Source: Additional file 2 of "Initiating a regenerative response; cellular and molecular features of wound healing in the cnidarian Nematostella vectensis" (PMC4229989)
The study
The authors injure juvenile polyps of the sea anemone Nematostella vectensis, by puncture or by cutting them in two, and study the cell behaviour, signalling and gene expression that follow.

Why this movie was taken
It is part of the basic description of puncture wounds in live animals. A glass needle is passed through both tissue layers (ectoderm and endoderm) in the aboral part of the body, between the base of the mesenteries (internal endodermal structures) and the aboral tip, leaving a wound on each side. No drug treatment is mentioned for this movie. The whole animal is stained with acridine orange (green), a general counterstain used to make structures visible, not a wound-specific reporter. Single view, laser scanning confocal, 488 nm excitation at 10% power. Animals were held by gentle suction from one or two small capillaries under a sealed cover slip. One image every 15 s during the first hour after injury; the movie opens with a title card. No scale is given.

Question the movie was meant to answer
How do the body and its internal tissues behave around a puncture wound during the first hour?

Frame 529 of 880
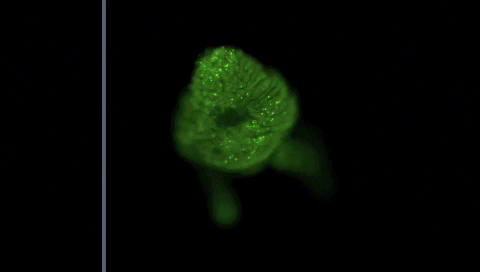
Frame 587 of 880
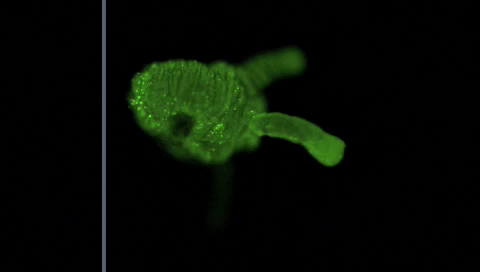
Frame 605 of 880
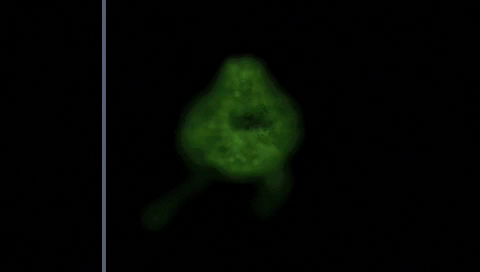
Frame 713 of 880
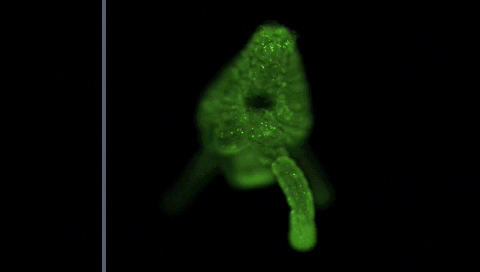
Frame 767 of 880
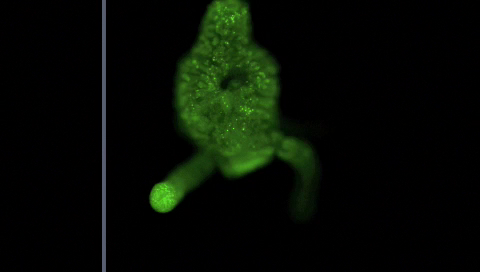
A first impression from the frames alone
The hole often stays wider around the body than along it, even when the column is extended. Seen: the dark opening is a transverse oval in a short body (529) and also in the taller upright postures at 705-754, with a transverse tendency at 767 and 803. If axial shortening alone flattened the hole, elongation should round it or stretch it along the axis. Known: in a pressurised cylinder hoop stress exceeds axial stress, and circular muscle adds circumferential tension. Inference: the opening may report hoop tension or retraction of cut circular fibres, and so the mechanical load that closure must overcome. Tilt can also shorten the axial dimension.

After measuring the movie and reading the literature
Needle hole looks wider around than along body
In one filmed sea anemone a needle hole appears, in the later part of the first hour, as an oval lying across the body even when the animal is stretched, but a flat single view of a collapsed, leaking animal cannot say what pulls or squeezes it into that shape.

The tests that would decide the mechanical reading cannot be run here: there is no depth stack, relaxant, fibre label, pressure measurement or second animal with a face-on hole. What can be tested is the shape.

When a polyp is pierced, the shape of the hole might show which way the wall is pulled. The first reader saw a transverse oval that persisted in a long column. In this movie that is right. Among images from frame 529 on, 82 of 87 usable ones are more transverse than 95% of synthetic round holes placed on the same animal, including 27 of 29 in the most elongated third. With no image excluded, 101 of 110 are still wider around than along; the exceptions are mainly images with mesentery in the hole or a split hole. The long axis is perpendicular to the body within 30 degrees in 85 of 87, more than shuffled axes give. Frame 767, one of those cited, does not support the claim (1.09, oblique).

The finding is narrower than it sounds. Before frame 529 only 5 of 15 usable images exceed the round-control range. Those images are all in tilted postures, so this may be posture, not time; posture-matched groups still differ, but hold 7-9 images each. The source's fixed holes at one and two hours look roughly round, and one drug-treated hole at six hours looks transverse.

Evidence on cause is mixed. The ratio can jump in one 15 s step as the body shortens (1.16 to 1.90 between 601 and 605), and changes in ratio and length are anticorrelated across 77 steps. But the same test against length/width is not significant, several large lengthenings come with a more transverse hole, and three predictors explain only 21%. Bodies of similar length differ: 1.60-1.88 at 701-721, 1.24-1.39 at 809-821. Whole-body tilt alone is implausible at 709-721, but a locally sloping wall is not excluded.

Pressure-driven hoop stress is unlikely, because the paper reports that punctured animals cannot hold water. Cut ring muscle is anatomically reasonable but untested. I favour, at about 55% and by inference, a soft hole flattened by shortening, folding and bending of a collapsed wall with projection adding to it.

The source, the nearest paper, reports deflation and compaction but not hole shape in the passages and figures examined. What is new is one measured shape in one animal, of a kind anisotropic wall mechanics would lead one to expect.

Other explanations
1) Retraction or tone of cut ring muscle (25%). For: ring-muscle cells run around the wall between mesenteries and longitudinal muscles lie in the mesenteries; oval persists in 27 of 29 elongated images. Against: kept early holes are near-round (5 of 15 above 1.13), though posture and mesentery confound this; T changes within 15 s. Untested. 2) Pressure hoop stress (under 5%): the paper reports loss of positive gastrovascular pressure; pressure not measured here. 3) Projection or local wall slope alone (13%). For: no depth data; strong posture dependence (late median T 1.23 at axis under 40 deg, 1.70 at 75-105 deg). Against: whole-body tilt of a round hole would need 269-308 px true length at 709-721 versus 187 px longest seen; T unrelated to aboral/oral brightness (rho -0.09) or body intensity (rho -0.12); median T 1.57 in 37 images with evenly bright ends. These are weak proxies for tilt and do not exclude a local slope. 4) Segmentation artefact (about 2%): synthetic controls pass, but 9 of 110 images have T of 1 or less when none is excluded. 5) Mesentery reshaping the visible opening: clear cases excluded by eye; residual effect not measured.

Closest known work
Nearest: PMC4229989 (opened, the source): same movie, reports deflation and compaction after puncture; what is left as new is only the measured transverse shape in this one animal. PMC4088927 (opened, passages): ring and longitudinal muscle layout in Nematostella; no wounds. PMC13089338 (opened, passages): pressure-opened aboral valve with muscle rings; a natural pore, not a puncture. PMC11925399 (opened, passages): Hydra rupture holes at actin foci and anisotropic cell deformation along fibres; not puncture orientation. PMC5735930 (opened, passages): Clytia wound closure by crawling or purse string; no body-axis orientation in those passages. PMC4958993 (seen in search only): skin tension is direction-dependent. That wounds gape along anisotropic tension is established knowledge. The searches run found no report of transverse puncture ovals in polyps.

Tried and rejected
Axis from tentacle attachments was biased with one visible tentacle, replaced by tip-to-centroid. First measurement run gave no output, repeated. Regression of hole angle on axis angle (slope 0.82) discarded: unwrapping builds in correlation. A change from round to oval over time is not claimed: early images lack upright postures and posture-matched groups have only 7-9 images; within the later part T versus frame is rho 0.17, p 0.13. Closure from falling area not claimed, since focus and view change. Dropping the exclusions lowers the count from 87 of 87 to 101 of 110 with T>1.

